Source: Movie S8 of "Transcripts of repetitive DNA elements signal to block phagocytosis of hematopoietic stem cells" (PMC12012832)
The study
The authors film macrophages meeting newly formed haematopoietic stem and progenitor cells (HSPCs) in living zebrafish embryos. A macrophage may engulf an HSPC completely ("dooming") or take a small piece without killing it ("grooming"). They ask which signals in the HSPC decide the outcome.

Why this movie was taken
It shows an embryo treated with CM272, a G9a/DNA methyltransferase inhibitor; Movie S7 is the DMSO control. Drug was added at about 2 days post-fertilisation for about 24 h (2 or 5 µM; the paper gives both), with live imaging at about 3 days, in the caudal haematopoietic tissue according to the text. Blue: macrophages (mpeg1:BFP). Red: HSPCs (runx1+23:mCherry). Green: isg15-EGFP, reporter of an interferon-stimulated gene. White objects are also visible; the caption does not explain them. Single panel, fluorescence time-lapse, 22 frames about 4 min apart, clock 0 to about 1 h 25 min. Scale bar 100 µm.

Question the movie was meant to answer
In a CM272-treated embryo, which cells carry the isg15 reporter, how do HSPCs and macrophages behave, and what happens to HSPCs that macrophages contact?

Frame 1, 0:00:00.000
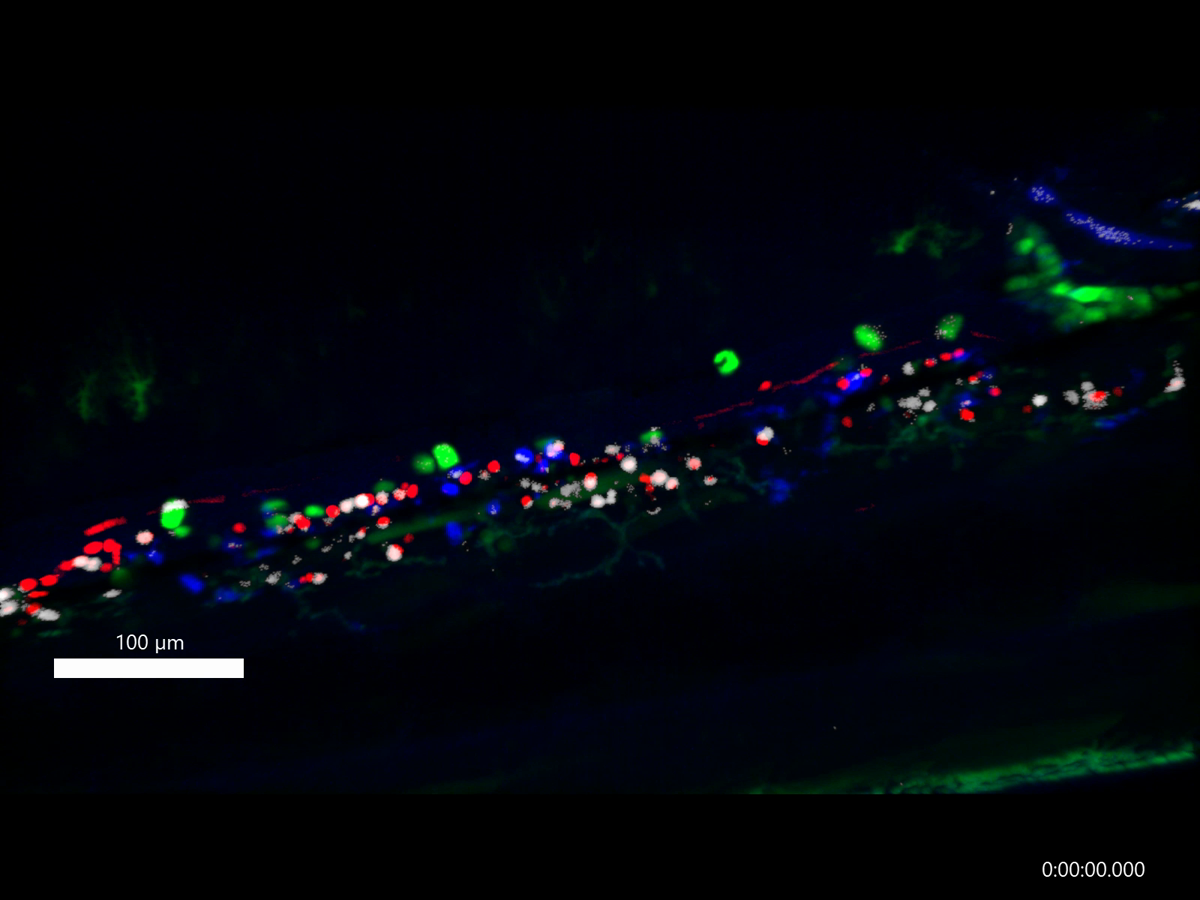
The caudal haematopoietic tissue is a vascular plexus in the tail where new HSPCs lodge, divide and meet resident macrophages. In earlier work, surface Calreticulin drew macrophages to HSPCs, which were then held, groomed or engulfed whole (PMC9524573). CM272 blocks G9a and DNA methyltransferases and induces interferon-stimulated genes in blood cancer cells (PMC5458547); released transposable elements could be the trigger. The movie asks whether isg15 induction coincides with a change in how macrophages treat HSPCs.

After roughly a day of drug, the niche is well populated: many rounded runx1+23:mCherry cells, about 6 µm across, line the tail axis, with mpeg1:BFP macrophages interspersed and some touching them. The fin fold and the region of the cloaca flank one margin, which must be ventral; the dark notochord flanks the other. The thin mCherry streaks along the ventral margin are probably cells carried in the caudal vein during scanning. The brightest isg15 reporter is in round cells 12–13 µm across along this margin, and in a tissue cluster near the cloaca; dim branched cells on the notochord side may carry it too, or be autofluorescent pigment cells. Few HSPCs show obvious reporter, but the white signal hides many. Its grainy texture suggests a computed overlap, of unknown channels.

One frame cannot show what contact leads to. The DMSO movie (S7) also has bright isg15 cells 11–13 µm across beside the cloaca, in the fin and along the vein, so these cells alone do not report the drug.

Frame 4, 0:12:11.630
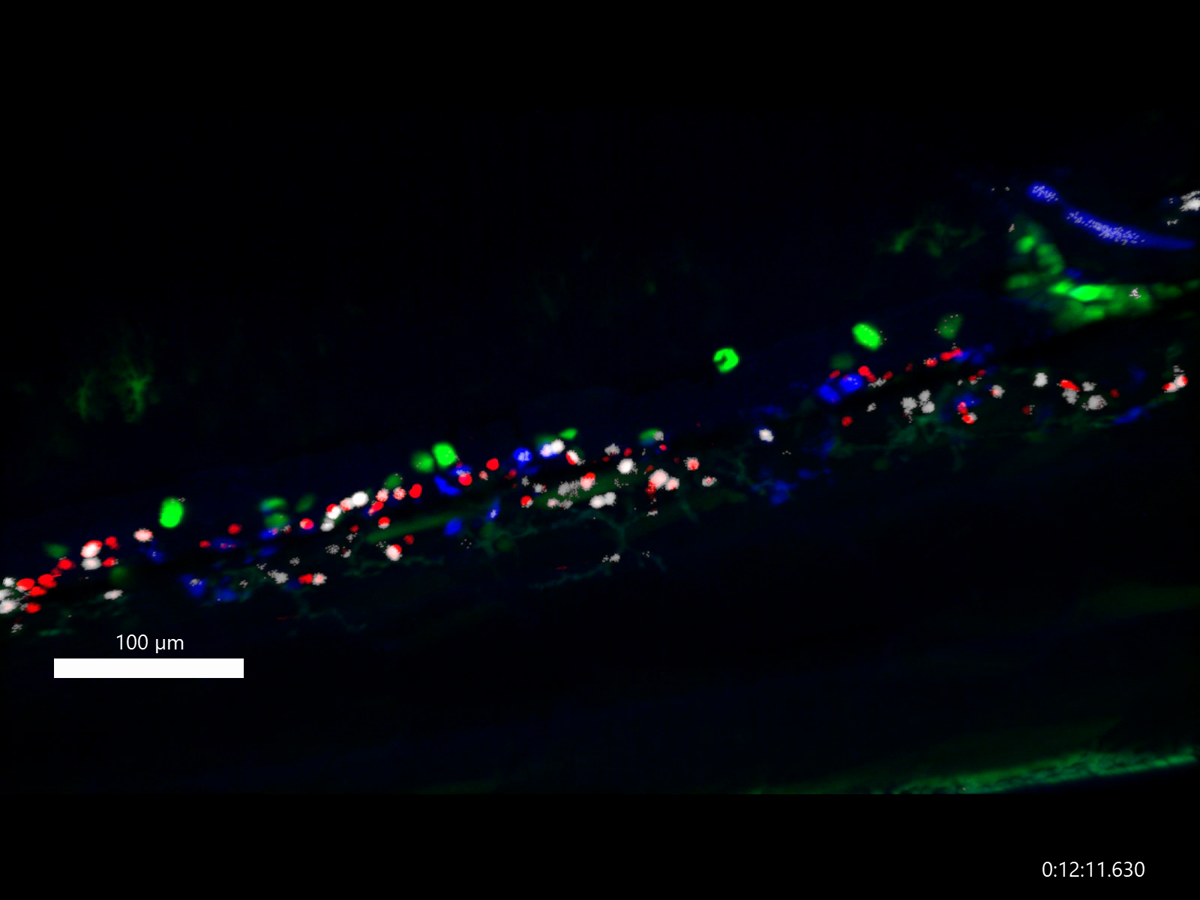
Most HSPCs stay lodged over these 12 minutes. The rounded runx1+23:mCherry cells largely keep their places, while a few at the tail-tip end shift and lose their stretched shapes. The long ventral streaks are gone by 4 minutes near the tail tip and by 8 minutes toward the cloaca, which supports cells passing in the caudal vein.

Macrophages shift and change shape locally. Near the isg15-bright cells on the ventral margin, mpeg1:BFP cells have spread and repositioned against several HSPCs, as expected of surveillance, but no engulfment can be followed there. Beside the paired isg15-bright cells, a mCherry speck about 3.5 µm across lies within a macrophage's BFP outline at 8 minutes and is not seen at 12, too brief to call uptake. At one isolated contact in mid-niche, mCherry disappears within 4 minutes while the white signal and adjacent BFP remain. The HSPC may have detached, or the white may mask it, so this is not evidence of killing.

The large isg15 cells barely move, and the brightest hold their signal, but a fainter one near the cloaca loses about a third, probably by slipping out of focus. Smaller, dimmer reporter cells appear beside the HSPCs, probably by migrating into view, since EGFP would not build up from nothing in minutes. Their identity is unknown.

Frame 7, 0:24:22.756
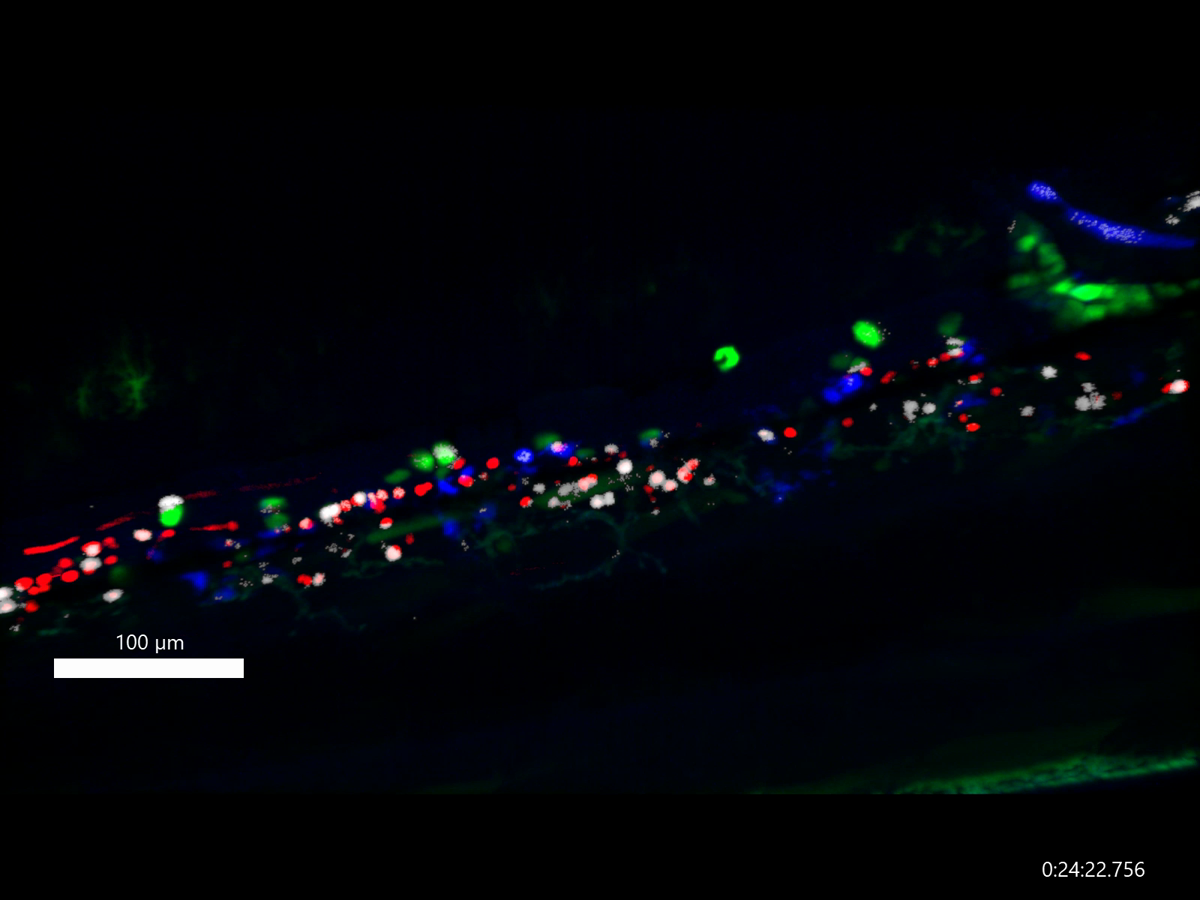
HSPCs in the niche make brief contacts with macrophages as well as lasting ones. At the mid-niche macrophage where mCherry vanished earlier, two HSPCs are beside it at 16 minutes, neither is visible at 20, and one round HSPC lies nearby at 24. Such rapid exchange favours arrival and detachment over killing as the explanation for the earlier loss. By contrast, toward the cloaca, an HSPC is seen against a macrophage pair beside an isg15-bright cell in every frame, with no resolved uptake. At another macrophage pair, between the paired isg15-bright cells and mid-niche, mCherry and white lie within the BFP throughout; this could be early engulfment, or cells lying at different depths.

Blood flow evidently continues, since mCherry streaks return along the ventral margin at 20 and 24 minutes. White signal suddenly covers part of two large isg15 cells in line with streaks at 24, which suggests overlap of mCherry and EGFP rather than reporter induction in an HSPC. The brightest isg15 cells hold position and brightness, whereas the faint one near the cloaca is down to about half its starting signal; with no change in its neighbours, loss of focus is likelier than reporter shut-off.

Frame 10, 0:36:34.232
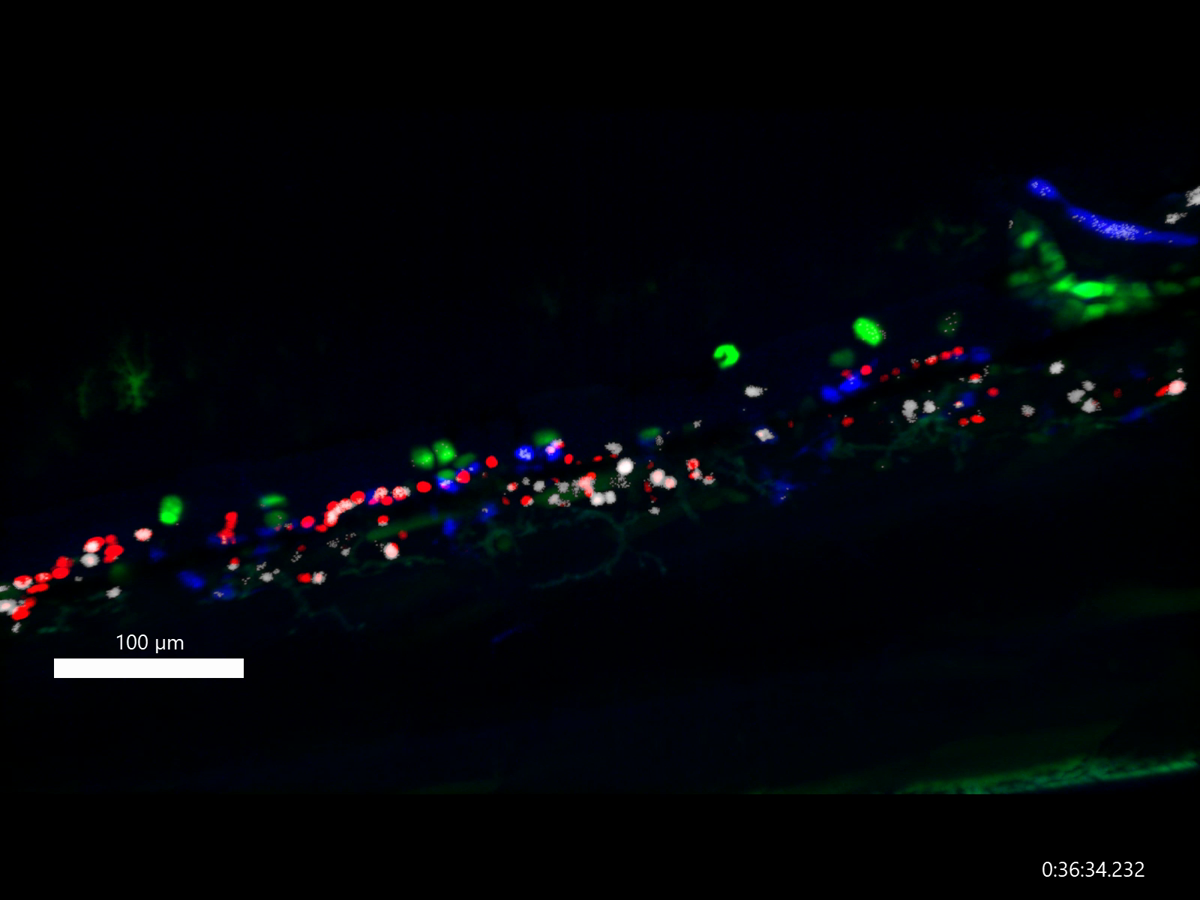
Lodged HSPCs are still rearranging locally, with no resolved killing. Near the macrophages at the tail-tip end, separate mCherry cells at 32 minutes give way to an upright, elongated mCherry shape at 36; this could be stacked HSPCs or one deforming. Along the mid-niche chain, neighbours pack closer and one cell looks stretched, probably as HSPCs crawl or squeeze along the vessel wall.

Toward the cloaca, the HSPC beside the macrophage pair keeps its mCherry despite apparent BFP overlap at 32 minutes, which favours contact over digestion. The overlap at the next macrophage pair persists without resolved uptake. Beside the paired isg15-bright cells, mCherry and white come and go within a macrophage's BFP outline at 28 and 36 minutes, and a small isg15 cell lies against it at 32 and 36; the macrophage is sampling close neighbours, or they overlap in depth.

White leaves the large isg15 cells when the blood streaks leave, and appears on a dim isg15 cell at the end of another streak at 28 and 32 minutes. This strengthens the mCherry–EGFP overlap reading, although white on the BFP-bright strip near the cloaca remains unexplained. White also fades on some HSPCs within minutes, faster than EGFP would normally be lost, so it cannot simply be read as their interferon response.

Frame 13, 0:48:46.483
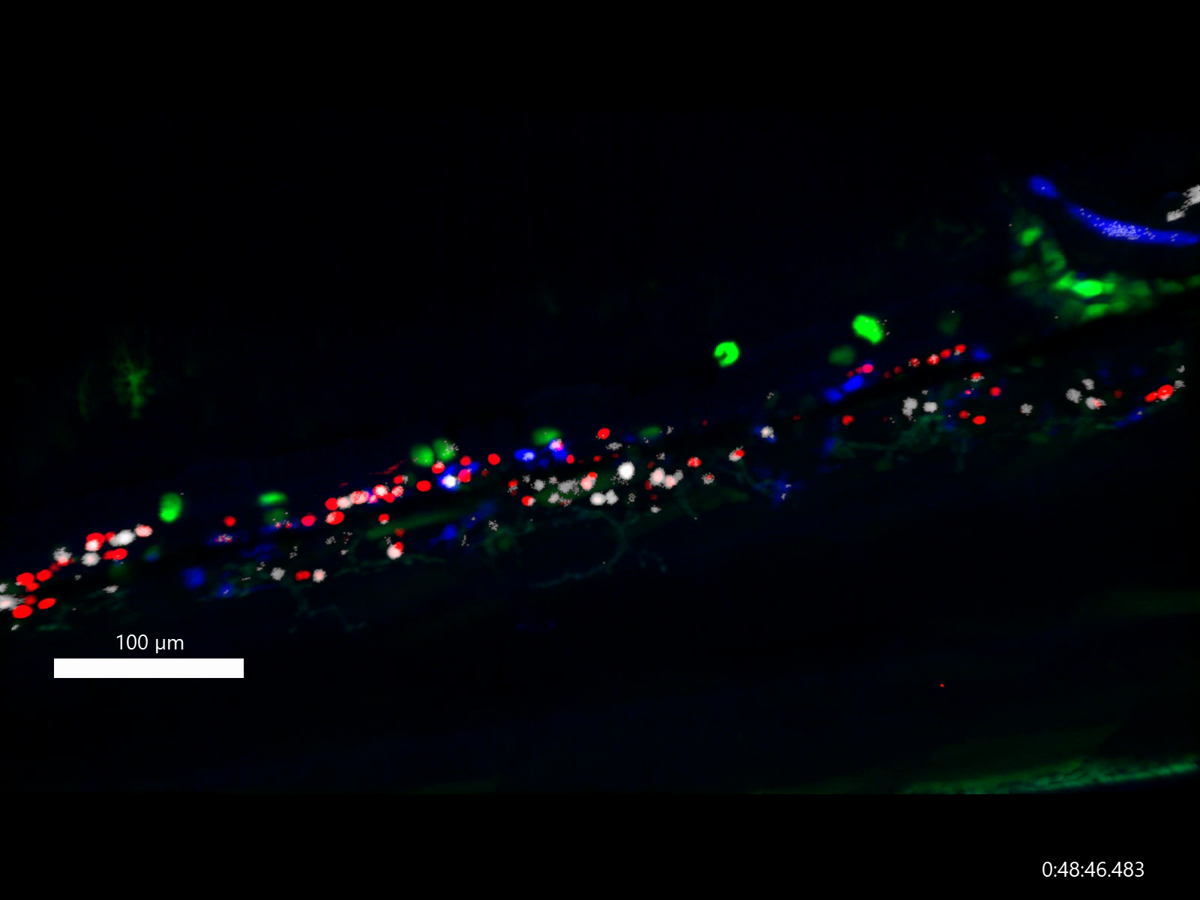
A macrophage beside the paired isg15-bright cells now gives the strongest candidate for close HSPC capture. At 40 minutes a bright white cell lies next to the mpeg1:BFP signal; by 44 and 48 minutes a white body sits about 9 µm away, bordered by BFP. This could be a macrophage drawing a cell in, close wrapping, or overlap in depth. An HSPC has occupied the first position since early in the movie and still does, so the white cell may only have lain over it. Neither engulfment nor death is established.

At the tail-tip end, the upright mCherry shape resolves by 40 minutes into one round HSPC that persists beside a macrophage, so a transient stack is likelier than lasting deformation. Speckled signal remains on that macrophage, but no piece was seen being transferred. A single mCherry streak on the notochord side at 44 minutes is probably a cell in the dorsal aorta, or one of its branches.

A second bright white cell joins the HSPC chain at 40 minutes and shifts along it, probably a newly lodging cell. Its persistent white could mean mCherry with isg15-EGFP, unlike the speckle appearing on the large isg15 cells beside a blood streak at 48 minutes. Those large cells stay put, but one of the pair has lost about a third of its brightness while its neighbour has not. That argues for a shift in focus rather than a shared reporter response.

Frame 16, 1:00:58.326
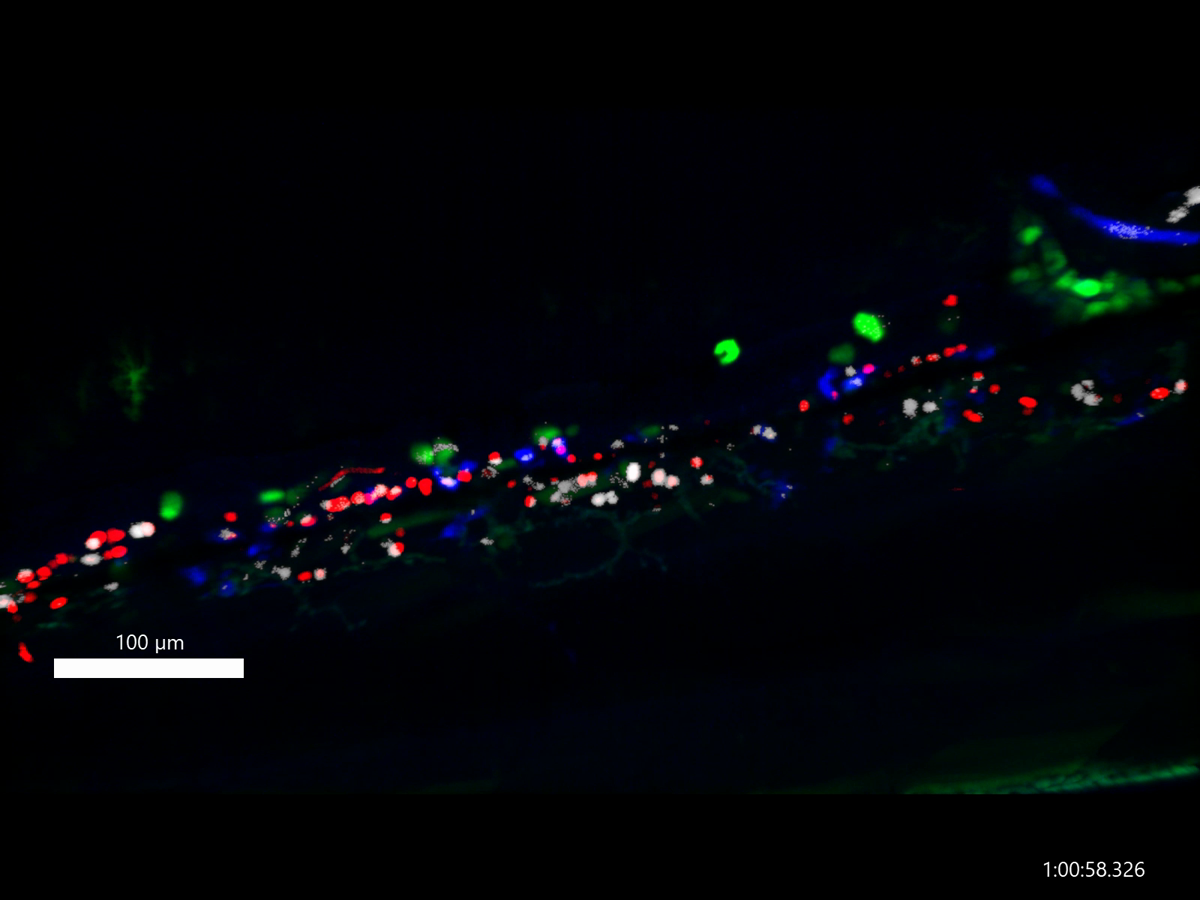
The macrophage beside the paired isg15-bright cells still holds the capture candidate. The white body merges with mCherry signal at 52 minutes, then lies at 56 and 61 as an elongated body with mCherry, enclosed by BFP in projection. This fits an HSPC or a large piece of one being taken up, but neighbours crowding over the macrophage would look similar. The HSPC next to it stays intact.

Contact elsewhere is long-lasting. At the next macrophage pair, mCherry remains in BFP overlap. At the pair nearer the cloaca, the HSPC is briefly streaked at 56 minutes but round again at 61, when a mCherry speck about 3 µm across, smaller than an HSPC, appears within the other macrophage. It is the size expected of a groomed piece, although no donor was seen giving it up.

Cell traffic continues: a streak returns along the ventral margin, and lone HSPCs appear on both the fin and notochord sides of the niche at 61 minutes. Two dim isg15 cells are visible only at 52 minutes, probably mobile reporter cells passing through; the large ones stay put, though the one nearest the tail tip is now dimming as well as one of the pair. Near the tail-tip end, white gives way to plain mCherry at one site within 4 minutes, through cell exchange or lost overlap, not reporter shut-off.

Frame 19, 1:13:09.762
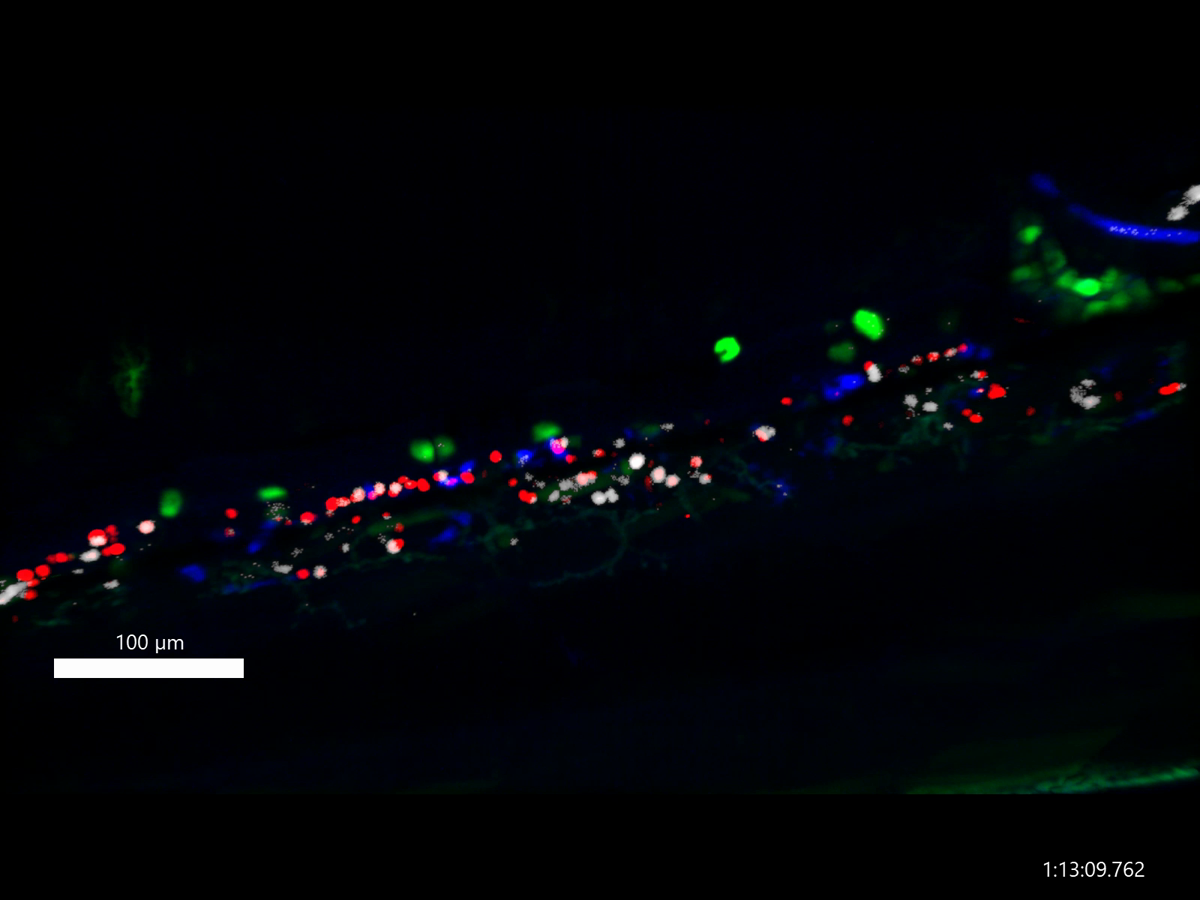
HSPCs keep exchanging through the niche, and losing one from view still does not mean it was killed. Near the tail-tip end, a tight pair with strong white signal separates at 65 minutes, one cell moving toward an isg15-bright cell; only one, with less white, remains from 69. No mpeg1:BFP is resolved there, so the other probably detached into the flow, where a streak is again visible at 65. The lone HSPC on the fin side lingers at 65 and 69 minutes, then also leaves its place without a visible macrophage contact.

The capture candidate beside the paired isg15-bright cells now looks stronger. At 65 to 73 minutes a mCherry body 4–5 µm across, a little smaller than most HSPCs, lies within the BFP outline of a compact, elongated macrophage, while a separate HSPC stays intact beside it. Uptake of a cell or a large piece would explain this; depth overlap is not excluded.

At the pair nearer the cloaca, the mCherry speck within one macrophage is still visible but smaller and fainter, compatible with a piece being degraded or turning out of view. The HSPC beside its partner keeps its mCherry, with a white cell against it. At the pair between, mCherry stays in BFP overlap without visible digestion. Two large isg15 cells have dimmed to roughly half their starting signal, while other bright ones hold.

